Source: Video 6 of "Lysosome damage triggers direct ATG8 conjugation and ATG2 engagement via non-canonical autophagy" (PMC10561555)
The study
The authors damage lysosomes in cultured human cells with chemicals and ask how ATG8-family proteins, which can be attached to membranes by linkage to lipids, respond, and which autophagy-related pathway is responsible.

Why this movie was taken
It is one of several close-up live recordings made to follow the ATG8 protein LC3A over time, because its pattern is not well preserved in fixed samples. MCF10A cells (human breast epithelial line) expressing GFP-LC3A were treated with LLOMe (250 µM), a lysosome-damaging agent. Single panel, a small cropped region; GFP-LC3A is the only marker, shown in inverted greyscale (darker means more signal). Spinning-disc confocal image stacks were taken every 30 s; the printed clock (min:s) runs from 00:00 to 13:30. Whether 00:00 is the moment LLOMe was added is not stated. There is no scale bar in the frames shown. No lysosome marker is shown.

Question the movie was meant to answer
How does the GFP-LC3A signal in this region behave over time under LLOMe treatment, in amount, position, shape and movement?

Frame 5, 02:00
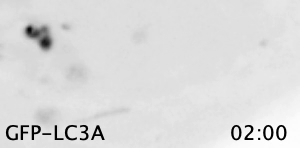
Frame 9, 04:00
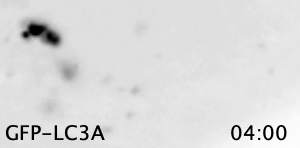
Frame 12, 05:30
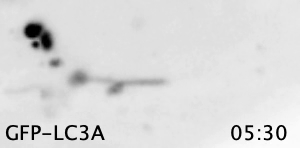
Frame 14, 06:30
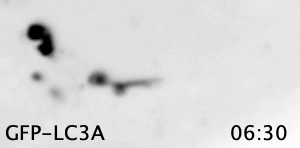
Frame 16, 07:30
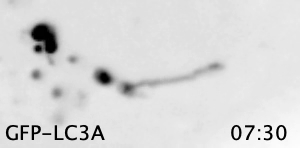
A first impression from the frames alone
LC3A-positive compartments repeatedly extend long, thin, short-lived LC3A-positive tubules. Seen: threads appear at 01:30-02:30, 05:30-07:30 and 08:30-10:30, and as curved links at 11:00-12:30. At least two look rooted in an LC3A-rich body. They lengthen strongly within 30 s, pause, regrow and disappear. Established: lysosomal damage can cause LC3 lipidation by CASM or autophagy, and damaged lysosomes can tubulate. Inference: lipidated LC3A is carried on, or helps shape, membrane pulled out of damaged lysosomes. Such thin, transient membranes could explain why the LC3A pattern survives fixation poorly. It is unknown whether LC3A drives tubulation or only rides along.

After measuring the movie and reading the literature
Damaged lysosomes sprout short-lived LC3A tubules
In a cell given a lysosome-damaging drug, two LC3A-carrying bodies in this clip each grew a thin thread that lasted about two minutes, and one thread broke into small vesicles, which the source paper already reports and prints from this same movie.

What cannot be tested here comes first. The movie carries no lysosome marker, and no opened movie shows untreated, CASM-deficient or lipidation-deficient cells. The pixels can show threads, not what they are made of or what makes them.

Four thread events occur in one region. Three are supported by measurement. Beside the hazy body a thread appears between 05:00 and 05:30, lengthens from about 42 to 120 pixels between 06:30 and 07:00, and by 08:00 is a row of beads. From the saturated cluster a thread measures 81, 66, 92, 147 and 166 pixels over 08:30-10:30; the same route is blank at 08:00 and 11:00. These two are joined to LC3A-rich bodies. The earliest thread is real but joins the pale lower body in none of five frames, so the first reader's claim that this body extends it is not supported. The late curved links are visible, but their measurement also passes in control frames, so they stay unproven. One of four threads fragments; two shorten and regrow. Against the placement null, all 16 traced contrasts pass the 95th percentile but only 8 pass the maximum.

Tubules are visible in four of four other LLOMe movies, few and faint in Video 1, and not clearly in the single GPN movie. Those judgements are by eye, and the movies may not be independent.

The interpretation is partly supported. The paper shows LAMP1-positive puncta, microtubule-dependent tubules that persist without ATG13, and LC3A lipidation with CASM hallmarks. That favours CASM-marked lysosomes as the source of the threads. Against a simple version, the tubules lack LAMP1, and GPN relocalises LC3A without clear tubules. A separate LC3A-positive membrane touching the punctum is not excluded. Whether LC3A drives tubulation, and whether tubules explain poor fixation, is untested.

The finding is already the paper's. Video 6 is captioned as vesiculation of GFP-LC3A tubules, Fig. 2G example ii prints frames 14-17 of this clip, the text describes tubules emanating from puncta and their scission, and Fig. 4I models it. A later review treats LAMP1-negative, CASM-dependent tubules as a known class but credits LRRK2, whereas the source sees no clear effect of LRRK2 inhibition. Only the regrowth detail, in two events from one region, is unremarked in the passages read. Score low.

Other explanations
Shares below sum to about 100% with the 80% above.
1. Separate membrane (recycling or ER-derived) that carries LC3A and touches a punctum, about 12%. For: LAMP1-negative tubules; event 1 unjoined. Against: events 2 and 3 are continuous with bodies in 5 frames (14-16, 18-19). Not excluded.
2. LRRK2-driven tubulation (LYTL) as driver, about 4%. For: LLOMe-induced, sorts into vesicles, described as LAMP1-negative. Against: MLi2 removes Rab10 phosphorylation (Fig. S2C) without a clear fall in tubules (Fig. 2H).
3. Autophagic lysosome reformation or TBC1D15 tubulation, about 2%. Against: tubules form in ATG13 KO, within minutes, without LAMP1; Vps34 inhibition does not raise them.
4. GFP-LC3A on microtubules without membrane, about 1%. Against: one thread breaks into vesicle-like beads and threads end on bodies; lipidation-dead LC3A not tested.
5. Noise, chance alignment or body halo, about 1% for events 1-3; for event 4 not excluded.

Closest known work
Nearest: PMC10561555, the source (opened): same clip, same claim, plus LAMP1-negativity, nocodazole and ATG13 KO. Left as new: only that two threads shorten and regrow before loss, an extra detail of 'highly dynamic'.
PMC11983544 (opened, CASM review 2025): describes a CASM-dependent class of LAMP1-negative tubules after lysosome damage, credits LRRK2 (the source finds no clear MLi2 effect), and summarises TBC1D15 tubulation needing canonical factors.
PMC12459091 (opened, JIP4/RILPL1, 2025): LYTL tubules from LLOMe-damaged lysosomes sort into vesicles; same form, different driver, LC3 not followed on tubules in the passages read.
PMC12583604 (opened, BLTP3A): CASM effector after LLOMe; no tubule report in passages read.
Bonet-Ponce 2020 and Bhattacharya 2023 known only through these papers.

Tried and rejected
Against or uninformative: (a) the curved-link trace passes in control frames 22 and 27, so it proves nothing. (b) Event 1 traced from the pale body was unusable in a check: control frame 8 passes, probably because paths could bend to other bright features or the label; the label-excluded profile of a check replaced it and found no join. (c) Event 2 in control frame 11 gives 3.2 grey levels with 54% of the path above threshold, and in frame 18 9.9 with a 35 px gap; weak positives from scattered vesicles. (d) Only 8 of 16 contrasts exceed the null maximum. (e) First lengths used different start points and partly ran through the hazy body (frames 12-13), so growth is re-stated from a check. (f) The automatic ridge counter rises in V3 (28 to 121), V4 (5 to 15-19) and V5 (4 to 13, then 5) but is flat in the main movie (4-6), where threads are visible, so its low counts are not evidence; in V1 and V2 texture dominates. Absence under GPN is by eye only. (g) Video 5 is not a duplicate of this clip. (h) The crop was not located in V1, V3 or V4 (best match 0.75).

